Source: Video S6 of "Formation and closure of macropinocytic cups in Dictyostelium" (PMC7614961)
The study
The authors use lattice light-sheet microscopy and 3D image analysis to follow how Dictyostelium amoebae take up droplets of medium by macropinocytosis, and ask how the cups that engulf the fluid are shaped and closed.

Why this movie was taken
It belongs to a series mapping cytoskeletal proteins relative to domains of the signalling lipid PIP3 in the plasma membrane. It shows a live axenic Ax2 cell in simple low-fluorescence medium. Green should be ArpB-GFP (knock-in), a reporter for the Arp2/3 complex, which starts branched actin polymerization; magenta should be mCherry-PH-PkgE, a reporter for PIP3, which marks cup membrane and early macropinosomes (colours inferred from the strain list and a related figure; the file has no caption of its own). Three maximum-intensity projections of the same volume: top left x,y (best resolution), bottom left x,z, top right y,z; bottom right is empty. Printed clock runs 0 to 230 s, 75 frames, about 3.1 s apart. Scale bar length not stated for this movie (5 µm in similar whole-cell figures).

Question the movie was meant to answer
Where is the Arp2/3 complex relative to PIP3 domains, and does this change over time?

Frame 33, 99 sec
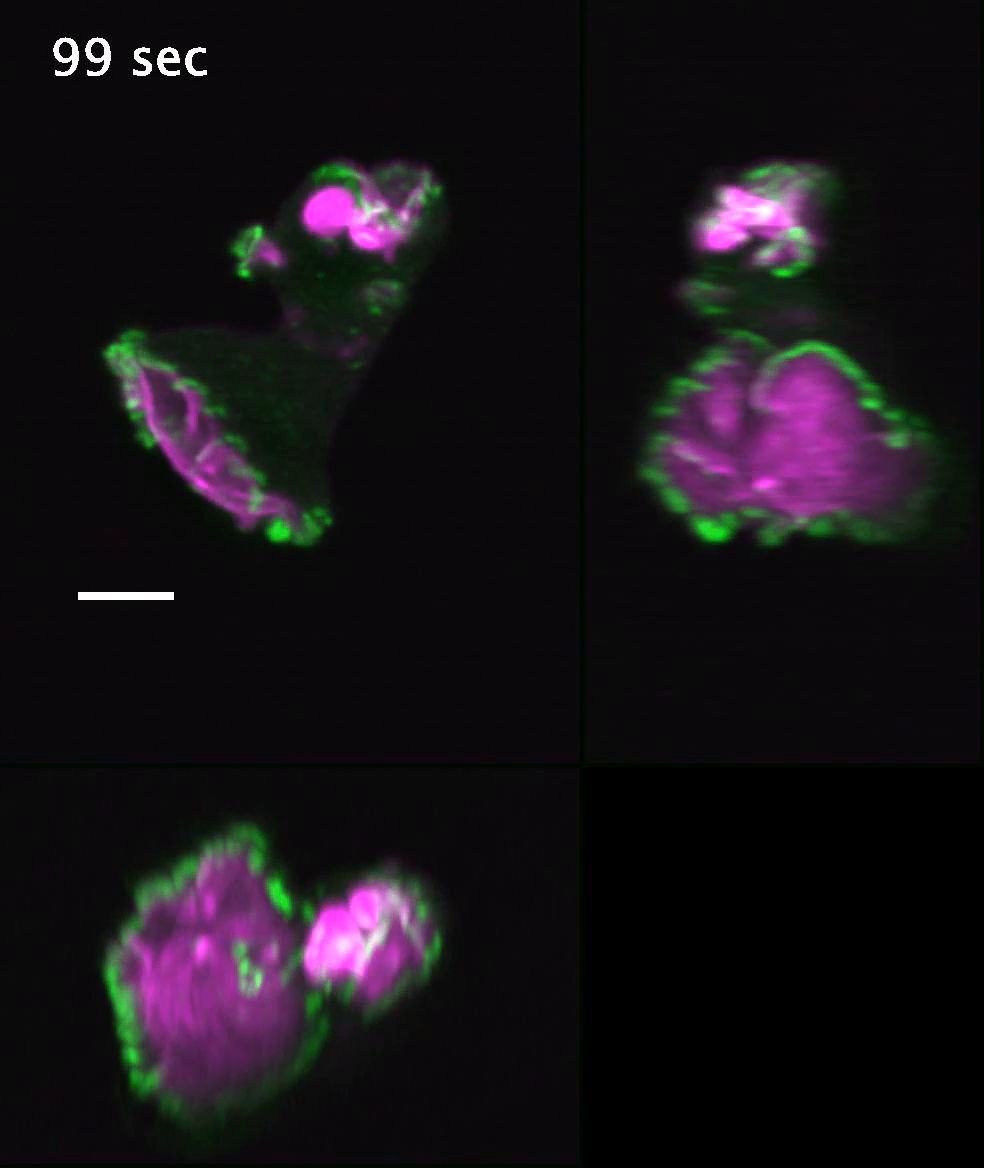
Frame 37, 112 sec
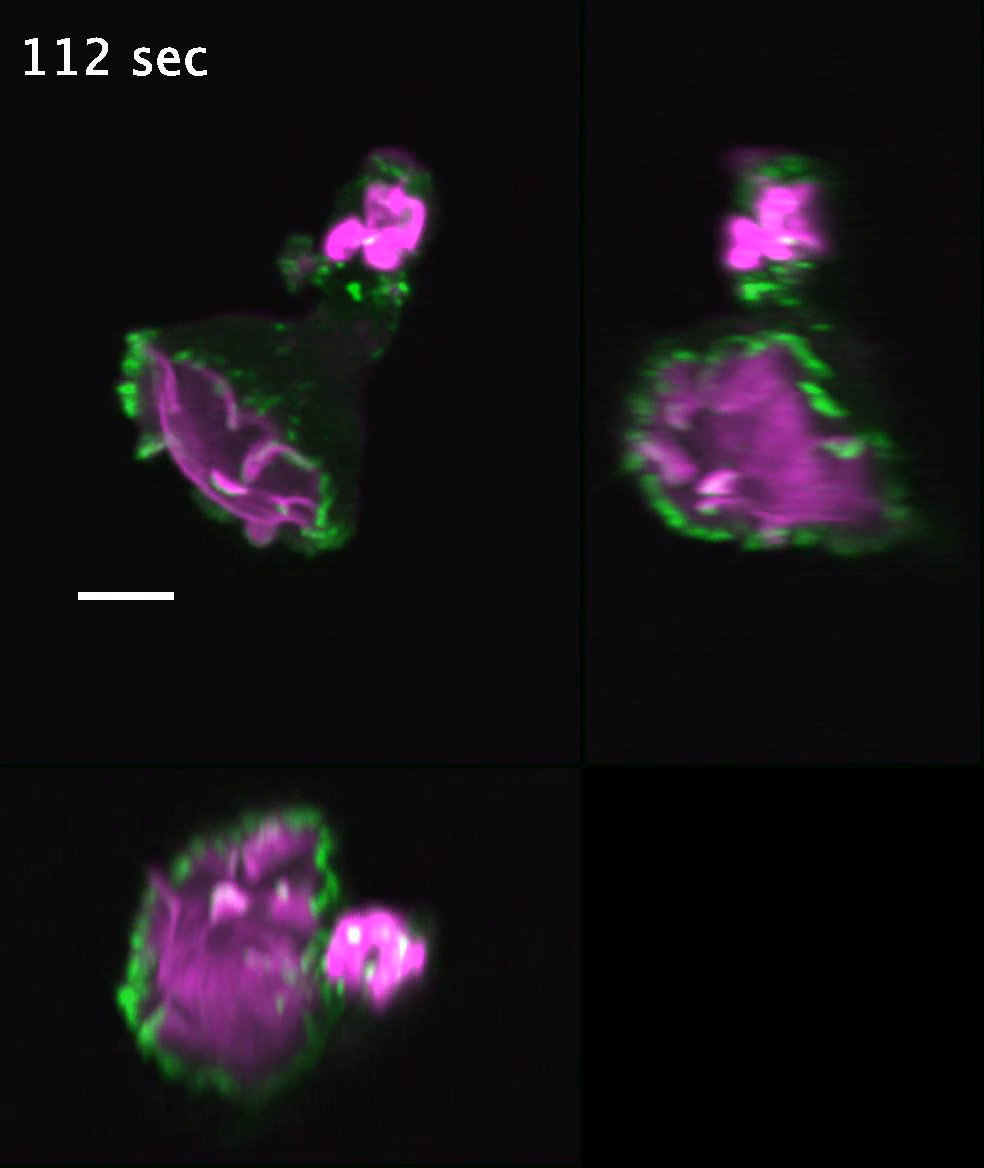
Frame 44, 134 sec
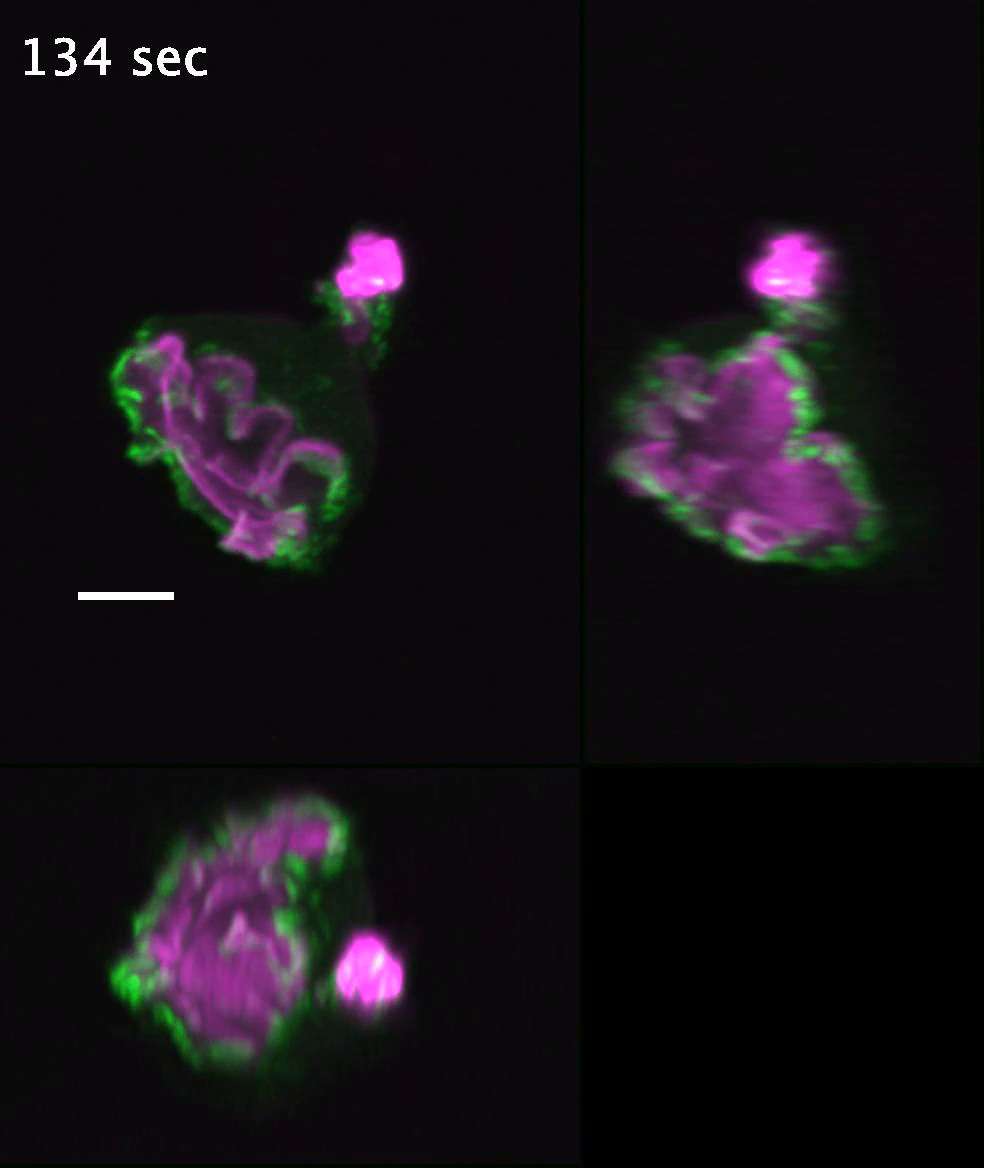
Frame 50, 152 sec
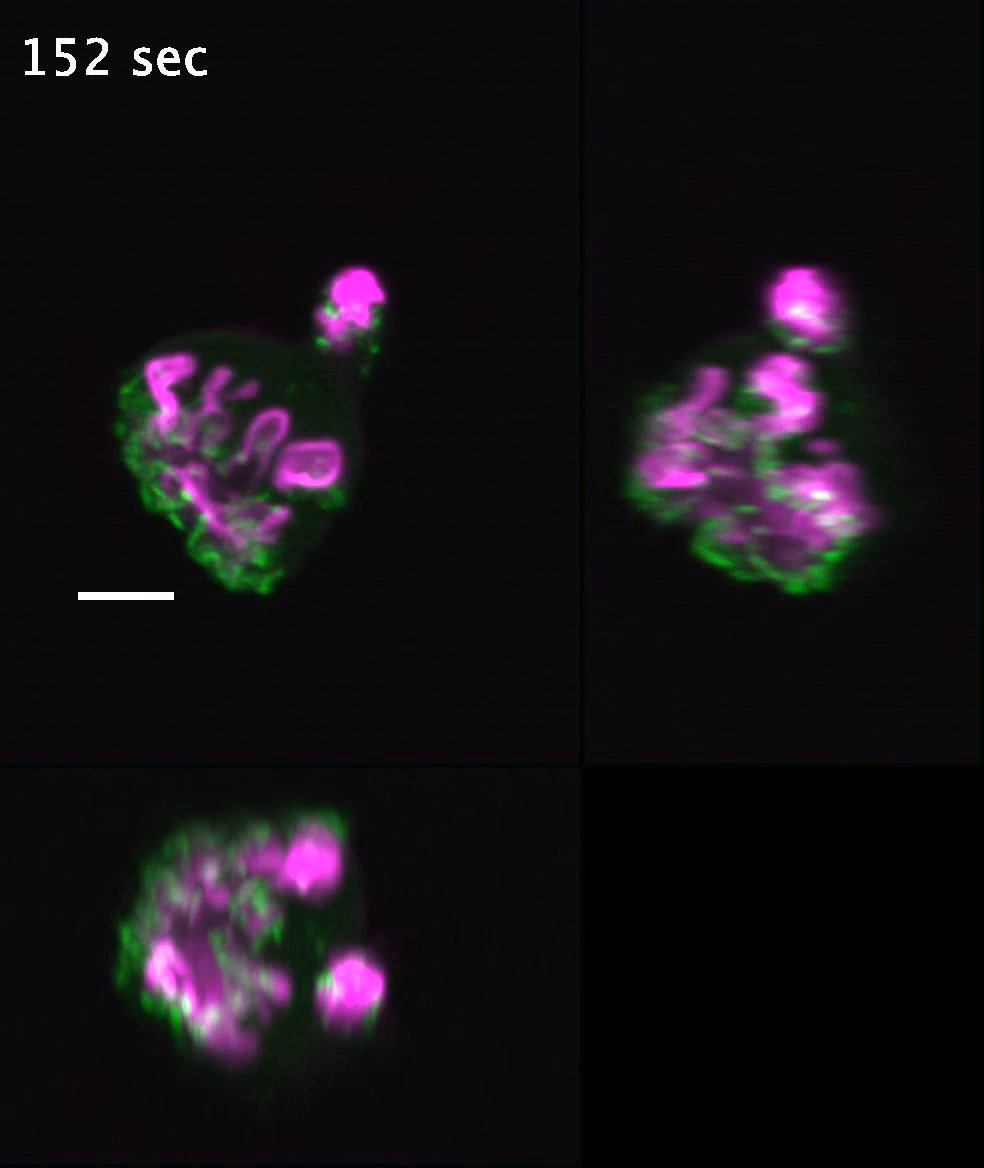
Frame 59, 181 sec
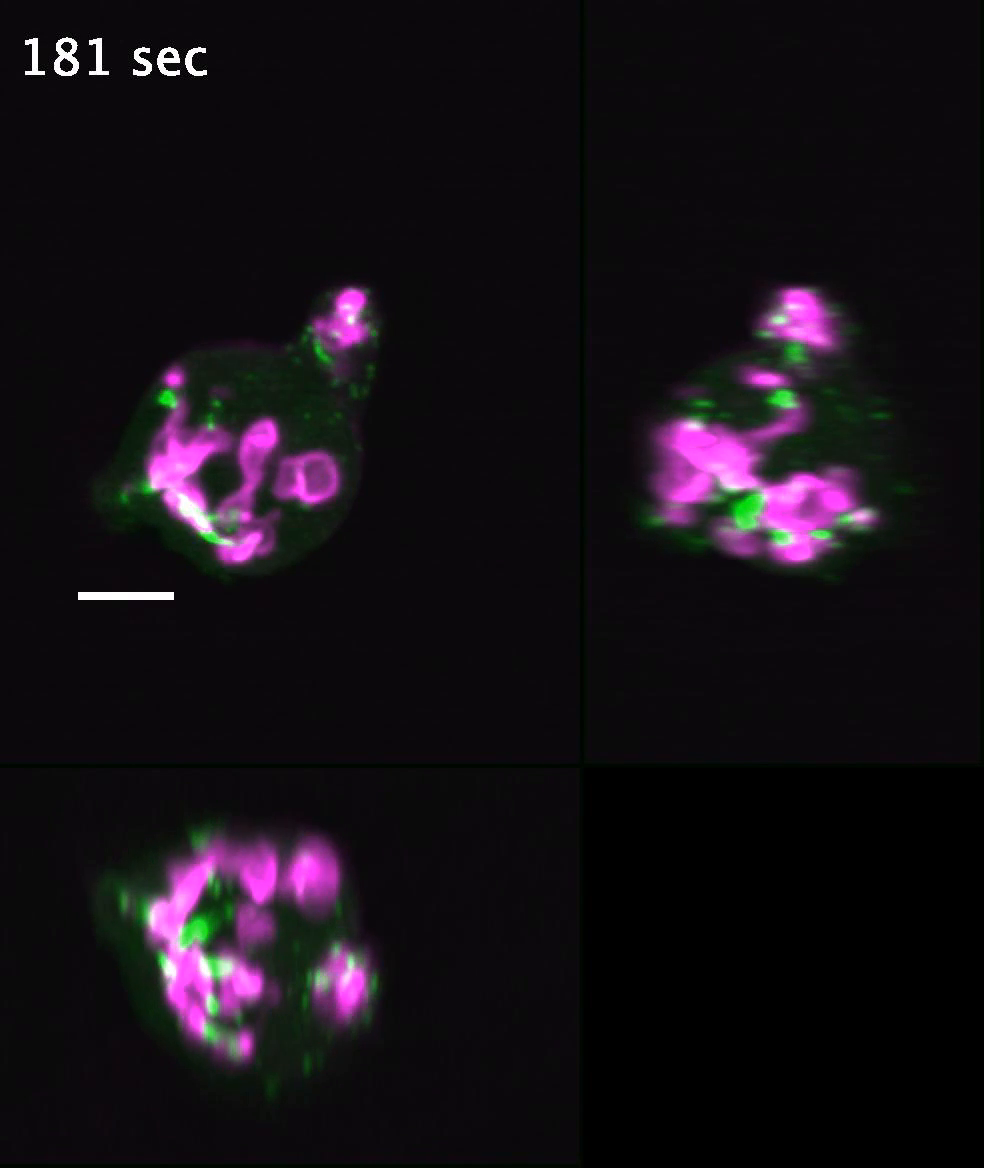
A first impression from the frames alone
A PIP3-rich cluster stays in a lobe tip for about 100 s, then moves suddenly into the body after ArpB leaves its base. Seen: the middle domain compacts into an intensely PIP3-rich cluster by 99-109 s and stays near the tip of a narrowing lobe until about 224 s. ArpB builds up just bodyward of it from about 106 s, persists as puncta near its base past 180 s and is mostly gone by 209-212 s. Between 227 and 230 s the cluster jumps inward and resolves into small round bodies. It keeps strong PIP3 this whole time, whereas the edge rings, closed near 146 s, have lost most of theirs by 221 s. Inference: branched actin at the neck may physically hold packed vesicles or unsealed membrane in the lobe, with release once it is dismantled. Vesicles still joined to the surface, or excluded from phosphatases and endocytic traffic, could keep PIP3 longer. Sudden motor-driven capture by microtubules, or pressure as the lobe contracts, could also explain the jump.

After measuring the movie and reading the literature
Stalled vesicle cluster drops inward after actin-nucleator spots fade
In one cell, one clump of freshly swallowed vesicles sat in a knob of the amoeba for nearly two minutes and began sliding into the cell body about 7-16 seconds after the last spots of actin-branching machinery at its base faded; this was seen once, at the very end of the film, so cause cannot be told.

No test of cause was possible: there is one event in one cell, with no actin inhibitor, fluid dye, F-actin or microtubule channel. What follows is timing.

Dictyostelium swallows fluid by closing PIP3-lined cups, and the source paper says the vesicles soon lose actin and PIP3. The first reader noticed an exception in Video S6: a PIP3-rich cluster that waits in a narrowing lobe and moves into the body after ArpB leaves its base.

The sequence is real, with corrections. Neighbouring cups close between about 93 and 112 s and pack together in the lobe, and ArpB gathers on the bodyward side from 103-112 s. The lobe shortens until about 165 s; then its tip stays still and the cluster holds station until 214 s. ArpB puncta at its base fall from five or six at 190-202 s to one at 211 s and none at 214 s. Projections place one punctum probably inside the lobe, against the cluster. The cluster drifts at 218-224 s and accelerates to about 0.42 um/s at 227-230 s, when the file ends. Views agree and there is no splice.

Several measurements count against a causal reading. Base ArpB was also low at 137 and 155-162 s, with no release. Puncta vanish from the lobe tip and upper body as well as the neck, although cytosolic green is steady, so bleaching is not the reason. The jump is an accelerating move, not a single-frame event. PIP3 is hard to judge: projected signal drops 53-70% by view, but the cluster also compacts and saturates. It stays bright while the edge ring fades, yet other vesicle groups stay saturated too.

I favour, at about 45%, macropinosomes enmeshed in residual cup actin until it turns over, then moved by an unidentified force. Coincidence, a late-breaking tether and plain motor transport remain open. Lobe contraction is unlikely to drive the jump, because the tip is static.

The paper uses this movie only for Arp2/3 rings; Fig S3B is an early still. I found no delayed release described. The nearest paper opened, PMC8590015, shows human macropinosomes trapped in subcortical actin and squeezed inward as it is shed. What is left as new is one slow, clustered Dictyostelium example with Arp2/3 timing. Sampled viewing found 0 repeats in three movies, none with ArpB.

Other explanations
(a) Coincidence: scattered ArpB puncta fade late across the cell and the vesicles move for unrelated reasons (about 30%). For: lobe-tip and upper-body loss too, earlier low-ArpB frames without release, n = 1. Against: the ordered timing and the probable internal punctum.
(b) Membrane still tethered or open to the surface, the move being tether rupture (about 15%). For: the paper reports tethers lasting 10 s or more; long PIP3 retention; a thin arc across the neck at 230 s. Against: no tether is resolved, and the move accelerates instead of recoiling at once. No fluid dye.
(c) Microtubule-motor transport alone (about 10%; it could also be the force in the best explanation). For: about 0.4 um/s is an ordinary motor speed (general knowledge). Against: no microtubule channel here; the paper found only fleeting contacts with cups.
(d) Pressure from lobe contraction at the jump: disfavoured, since the tip stays at y 277-280 and the lobe remains inflated; lobe volume was not measured.
(e) Drift, focus or splice artefact: rejected.

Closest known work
Nearest: PMC8590015 (opened at keyword passages): human nascent macropinosomes are coated and trapped in subcortical actin, shed it and are squeezed inward through gaps. Same: retention near the surface and inward release with uncoating. Left as new: a Dictyostelium example, a cluster moving as a unit, Arp2/3 timing, about 100 s in a lobe; one event, no perturbation.
PMC7616836 (opened at keyword passages): Dictyostelium vesicles keep actin and PIP3 'for some seconds'; here brightness lasts far longer.
PMC7614961 (source, read): complex closure and tethers, not delayed cluster release.
PMC10309190 (opened at keyword passages): later PI(3,5)P2 stages; not this event.
PMC8980073 (opened, but keyword hits were only references; abstract): Rab5-to-Rab7 maturation.
PMC8236918 (abstract only): CYRI-A on nascent macropinosomes.

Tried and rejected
Splice or repeated frames: none. Single-view focus effect: x,y and y,z agree. All ArpB puncta on unrelated cortex: not favoured, one is probably internal. Lobe contraction as driver: tip static. Whole-channel GFP bleaching: cytosolic green is steady at 31-35 from 171 to 230 s and a new ArpB-rich pseudopod forms. My own earlier statement that cluster PIP3 falls by 'at least 70%' is withdrawn: projected area shrinks too. Diffuse green on the late cluster may be bleed-through and was not counted as puncta. Automatic per-vesicle decay was limited by merging and saturation. A check was truncated at frame 71; a check covers the later positions and a check the later ArpB.

